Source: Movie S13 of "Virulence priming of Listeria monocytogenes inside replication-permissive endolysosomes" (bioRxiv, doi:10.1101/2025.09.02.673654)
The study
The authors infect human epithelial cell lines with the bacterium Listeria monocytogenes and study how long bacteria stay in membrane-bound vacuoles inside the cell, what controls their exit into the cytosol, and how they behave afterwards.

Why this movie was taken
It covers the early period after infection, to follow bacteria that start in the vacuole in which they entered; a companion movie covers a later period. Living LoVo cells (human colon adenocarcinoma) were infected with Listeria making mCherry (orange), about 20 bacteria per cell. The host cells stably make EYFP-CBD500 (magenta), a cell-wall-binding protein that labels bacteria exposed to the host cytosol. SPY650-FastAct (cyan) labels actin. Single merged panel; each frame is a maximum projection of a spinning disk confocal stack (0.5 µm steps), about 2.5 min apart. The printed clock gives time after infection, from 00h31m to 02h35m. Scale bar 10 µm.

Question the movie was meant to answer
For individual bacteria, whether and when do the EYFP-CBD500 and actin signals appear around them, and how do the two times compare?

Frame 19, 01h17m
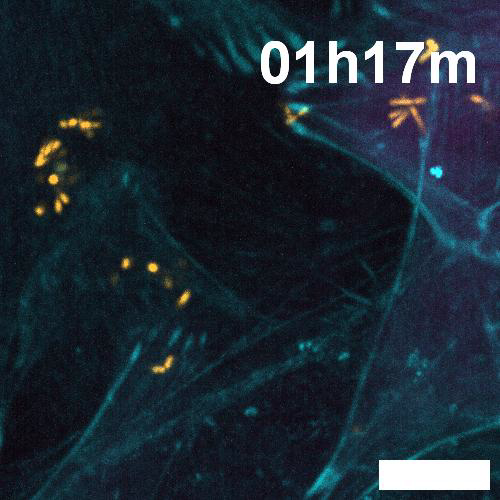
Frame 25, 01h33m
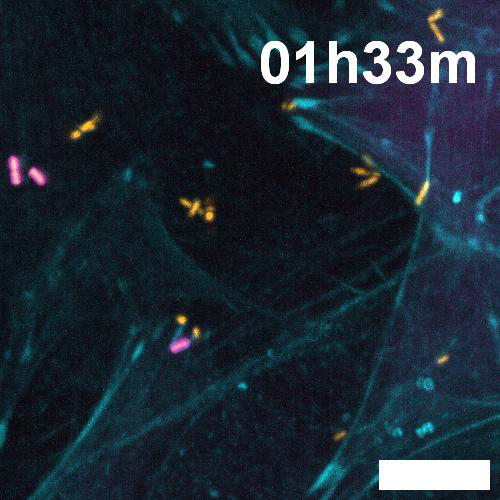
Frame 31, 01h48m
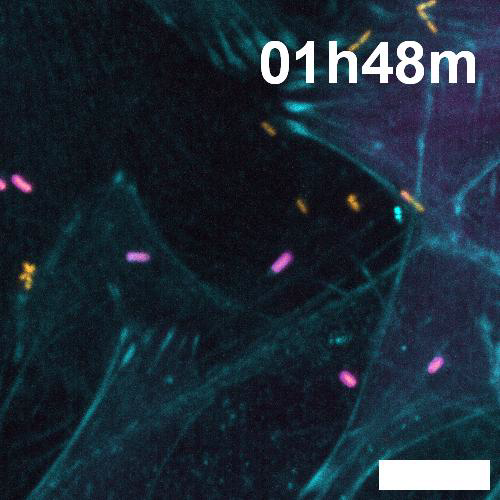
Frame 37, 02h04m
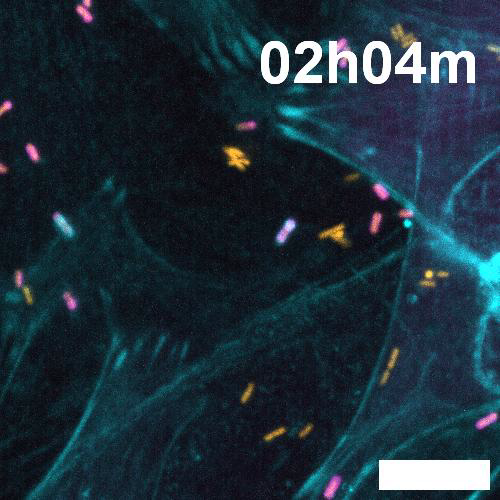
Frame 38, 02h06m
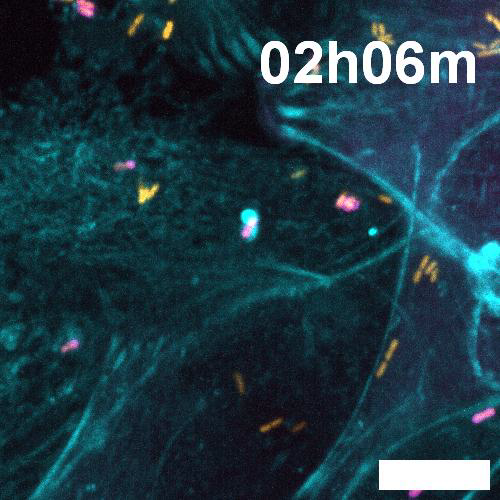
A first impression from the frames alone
Some uncoated bacteria move restlessly while confined to one spot, suggesting spacious fluid-filled vacuoles. Seen: the bacterium under the border cable stays within a few µm from about 01h22m to 02h01m, yet is kinked, fanned or repeated in most frames, while nearby uncoated rods are single and crisp. The group below the junction behaves likewise from about 01h53m to 02h06m, then gains EYFP-CBD500 and resolves into about four distinct rods. The notes treat fan shapes mainly as loose bacteria in the medium, but loose bacteria leave within one or two frames. Inference: these rods rotate during the z-stack inside a roomy compartment. A fall in tumbling when the wall becomes exposed could mark passage into crowded cytosol. Tight entry vacuoles would not allow this motion.

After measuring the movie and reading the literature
Wobbling Listeria settle before reaching the host cytosol
Some Listeria wobble on one spot for many minutes, but in the three bacteria or pairs followed from arrival to release the wobble ended 7 to 20 minutes before the cytosol marker appeared, which fits loose attachment outside the cell better than free movement in a roomy vacuole, although no stain showed which side of the membrane they were on.

The movie follows Listeria from half an hour after infection until some reach the host cytosol, where a cell-wall probe coats them. The first reader saw uncoated rods that stay in one place yet look kinked or fanned, and proposed rotation in roomy vacuoles that ends when the wall is exposed. No marker in this experiment shows whether an uncoated rod is inside or outside the cell, so the cause cannot be proved here.

The restless rod under the border cable is real. Over frames 26-35 it stays within about 2 µm but usually steps more than 1 µm per frame and is wider than crisp uncoated rods (8.2 against 6.3 px), while its neighbours and the actin fibres stay sharp. It ends as one small crisp uncoated rod and was never seen to become coated; a partner cell may have left instead. The group below the junction is different: four separate uncoated rods are visible at frame 38, before coating, so the reported order is wrong and that fan is partly several bacteria.

What matters is when wobbling ends. Three of three tracks seen clearly from a fan-shaped arrival to coating (one of them a pair) settle first and stay crisp and uncoated for about 7, 18 and 20 minutes. In 10 of 12 coated tracks outside the group, the last uncoated frame is a narrow rod or aligned pair; the other two are crisp pairs. Most of these were already crisp when first tracked. Some results go the other way: the rod at the reporter cell's tip changes in width but not in solidity, its fall in step size is not significant (p=0.11), and one pair spreads again for two frames shortly before coating.

The best explanation, about 65% likely, is that restless rods are loosely held outside the cell and become still on firm attachment or engulfment. The restless rod under the cable appears as a fan where nothing lay a frame before, like bacteria drifting in the medium. Adhering bacteria elsewhere show confined Brownian motion that weakens as adhesion strengthens (PMC5491521), and Listeria is reported non-motile at 37 °C. A roomy vacuole that tightens before rupture remains possible.

The paper's text and its Figs 6 and 7 do not discuss this motion. Three later movies show no persistent restless rod, but miss the arrival stage. What is left as new is small: the order wobble, settling, coating in three tracks of one movie. An outside-only antibody during imaging would decide.

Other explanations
(a) Rotation in a spacious vacuole (first reader). For: R confined to about 2 µm for over 20 min, uncoated. The authors' own Fig 7 cartoon draws some space round the rod in the entry vacuole, and pair 217 spreads late. Against: R begins as a freshly arrived fan; T and R go crisp while uncoated; 0 of 12 tracks show a lone blurred rod in the last uncoated frame; G coats over 2-3 frames, not together. A vacuole that shrinks before rupture would also give this order and is not excluded. About 15% for R. 
(b) Several bacteria or a hinged dividing pair. G holds four rods by f38; 135, 111, 217 and 274 are pairs. For R: two limbs often, sharp signal loss at f36. Against for R: faint ghost limbs, limb number changes, one compact rod at f31. About 15-20% for R; main account of G at f38-40. 
(c) Flagellar motion. Listeria is reported non-motile at 37 °C (PMC10470941). Under 5%, untested here. 
(d) Drift or focus artefact. Neighbouring rods and actin are sharp in the same frames. The fan shape does come from projecting a stack of a moving object. 
(e) Coating stops tumbling. Against: 3 of 3 arrivals settle before coating; one coated object in the upper cell is multi-limbed at f38-48, though it may be several bacteria.

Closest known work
Nearest opened: PMC5491521 (passages): adhering cocci on glass show confined Brownian motion that shrinks as adhesion strengthens, within minutes of contact. Same physical idea; differs in nanometre amplitudes, no host cell. 
PMC7580998 (passages): same cell line; half of bacteria leave entry vacuoles within 13 min; CBD coating on release; cytosolic bacteria move faster than those in eSLAPs. No wobble before coating in passages found. 
PMC10470941 (passages): Listeria landing and docking on HEp-2 cells, non-motile at 37 °C; no vacuole marker. 
PMC9973280 (passages): CBD and actin timing of escape in HeLa cells; no motion analysis in passages found. 
PMC8746789, PMC4868309, PMC10844605: search abstracts only; spacious vacuoles in macrophages, and Shigella vacuoles and macropinosomes. 
Left as new: only the order wobble, settling, coating in 3 tracks of one movie.

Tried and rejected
Solidity alone does not separate restless from crisp (T: 0.91 against 0.92), and doublets look like fans; half-maximum width was added. T's step test is not significant (p=0.11). Automatic links swap in crowded frames and at f37-38, where the field changes sharply (frame difference about 10 to 16), so R was not followed past f37. Colour unmixing was dropped because display colours saturate. The S14 width measure (median 9.3 px) includes thick and touching rods at a fixed threshold and is not comparable with half-max widths. eSLAPs in S14, S4, S8 look like packed round clusters, which does not test single rods.

